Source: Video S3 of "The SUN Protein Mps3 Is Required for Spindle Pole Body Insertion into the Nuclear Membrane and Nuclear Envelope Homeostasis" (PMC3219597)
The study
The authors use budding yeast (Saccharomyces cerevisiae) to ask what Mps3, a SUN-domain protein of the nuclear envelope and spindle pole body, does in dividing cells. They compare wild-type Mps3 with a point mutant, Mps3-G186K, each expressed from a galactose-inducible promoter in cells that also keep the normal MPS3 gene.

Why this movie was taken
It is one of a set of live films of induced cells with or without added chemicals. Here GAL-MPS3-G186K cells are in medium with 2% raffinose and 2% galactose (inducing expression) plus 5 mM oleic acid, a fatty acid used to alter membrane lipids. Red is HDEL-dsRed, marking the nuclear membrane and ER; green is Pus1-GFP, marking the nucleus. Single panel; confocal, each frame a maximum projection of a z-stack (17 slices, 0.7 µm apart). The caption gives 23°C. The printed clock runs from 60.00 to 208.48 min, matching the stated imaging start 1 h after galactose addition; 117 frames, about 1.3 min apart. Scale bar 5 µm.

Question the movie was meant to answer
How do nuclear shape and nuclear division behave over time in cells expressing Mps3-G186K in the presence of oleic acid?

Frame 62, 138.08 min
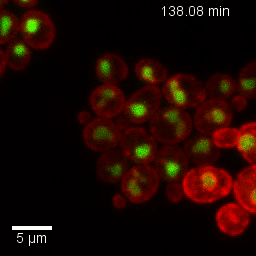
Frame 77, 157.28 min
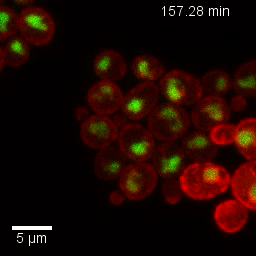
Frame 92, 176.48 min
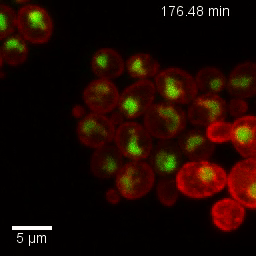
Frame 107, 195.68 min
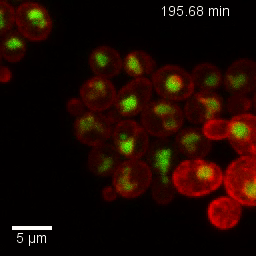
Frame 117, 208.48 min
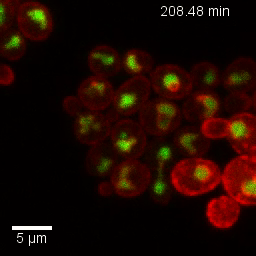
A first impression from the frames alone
A long-lived nuclear crescent rounds up while an HDEL-rich, Pus1-poor body condenses beside it. Seen: this nucleus stays bent, rod-like or bilobed for about 90 min. A faint HDEL-rich area appears in its crook from about 161 min. By 187-196 min the Pus1-GFP mass is round and the HDEL body is compact and bright against it. Known: Mps3-G186K overexpression adds extra nuclear membrane layers. Inference: slack envelope may have collapsed into a membrane stack that excludes nucleoplasm, so the nucleus looks round by Pus1 although the excess membrane remains. A nucleoplasm-only roundness score would then count this cell as recovered when it is not. Ordinary ER piled at the nucleus is the main alternative.

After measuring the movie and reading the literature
Nucleus rounds up beside a hollow membrane ball
In one of 18 tracked yeast cells making a mutant nuclear-envelope protein in oleic acid, a long-bent nucleus becomes nearly round while a hollow ball rich in an ER and nuclear-membrane marker, about a micrometre wide, forms against it; what the ball is made of was not tested.

Mps3-G186K makes yeast grow excess nuclear membrane, and oleic acid was reported to keep most nuclei round. The first reader picked one mother cell whose nucleus was bent for most of the movie and then round, with a membrane-rich body beside it. What decides the identity of that body, a pore, nucleolar or vacuole marker or separate z planes, is not in these data.

The event itself is real, in one cell. The nucleus stays bent round a dark, probably vacuolar space to about 160 min (eccentricity 0.86-0.88), then falls to 0.56 after 190 min. Over about ten frames, near 178-188 min, the brightest HDEL signal beside it rises by about a third. Display changes, clipping and repeated frames do not explain it, and a bright body turning into view should have been visible earlier in a per-channel projection.

One correction: the body is hollow. Its centre is dimmer than its rim in 15-17 of 18 frames with three ways of placing the centre, while two compact patches in other cells and dsRed-filled vacuole-like bodies give ratios of 1.0-1.2. The dip is shallow, about 8%. A shell fits better than the collapsed stack first proposed.

Several results count against a strong reading. Of 18 nuclei tracked here, only this one was clearly bent in mid-movie and then round, and only 1 of 7 late-round nuclei has such a patch. Pus1 area and sum fall late, so some rounding may be viewing angle. HDEL near the nucleus is 25% higher by the end than before the step, so folding alone is not shown. Looser patches occur in 7 of 49 mutant and 0 of 15 wild-type nuclei, which settles nothing.

The source paper's electron micrographs, without oleic acid, show several nuclear bilayers curling round cytoplasm, and nucleoli set apart in lobes. I favour an envelope-derived pocket at about 45%; a nucleolar lobe and ordinary ER round a small vacuole or droplet stay open at about 20% each.

The class is known. Excess Esc1 makes envelope fins that occasionally close into rings beside round nuclei, filmed live, and stressed nuclei engulf cytoplasm over 15-30 min. What is left as new is one live sequence in this mutant with oleic acid, which neither the caption nor the text describes. For this cell a nucleoplasm-only roundness score would miss an abnormal HDEL body. One cell cannot show that rescue by oleic acid is generally only apparent.

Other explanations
(1) Nucleolar lobe wrapped in envelope, about 20%. For: paper reports nucleoli partitioned into lobes (Fig 3C, Fig 4B region 2). Against: shell much brighter than the ordinary rim. No nucleolar marker.
(2) Ordinary cytoplasmic ER wrapping a small vacuole or lipid droplet, about 20%. For: the crescent bent round a dark, vacuole-like space for about 90 min; oleic acid feeds droplets (general knowledge). Against: persistent contact and notching of the nucleus, neither decisive.
(3) dsRed inside a vacuole, about 5%. For: such filled bodies exist in S4 and S5. Against: those give centre/shell 1.01-1.19, this gives 0.92-0.95.
(4) Rotation or overlap only, about 10%. For: late fall in Pus1 area and sum. Against: per-channel red peak rises about 35%.
(5) Bleed-through, display or repeated-frame artefact: rejected.

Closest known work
Nearest: PMC2222239 (opened). Esc1 excess gives double-membrane fins and rings off a quasi-spherical nucleus, with little chromatin and a possible signal above the rest of the envelope; infrequent live fin-to-ring conversion. Left as new: the mutant protein, oleic acid, and a long-bent nucleoplasm rounding at the same time, in one cell.
PMC3219597 (source, opened): same mutant, EM of multilayers round cytoplasm; fixed, no oleic acid, no sequence.
PMC9107791 (opened): nucleus engulfs globular cytoplasm over 15-30 min in zeocin, holes in Pus1, promoted by phosphatidic acid; our body sits at the edge.
PMC9375157 (opened): arrested nuclei bend round the vacuole; fits the crescent phase, no shell.
PMC7058695 (opened): Mps3 review; the passages read do not describe the sequence.
PMC12090705, PMC10298490: search openings only.

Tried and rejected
Phase correlation under-estimated drift; template matching and mask tracking replaced it. Bleed-through, clipping, brightness change, repeated frames: rejected. Pure rotation: disfavoured, not excluded. Solid stack: disfavoured by three centre placements and solid-body controls. Repeat among other S3 nuclei: none (1 of 18). Wild-type against mutant patch frequency, 0 of 15 against 7 of 49: inconclusive; scale-bar lettering detected as nuclei was removed. Seven searches found no report of the exact sequence.

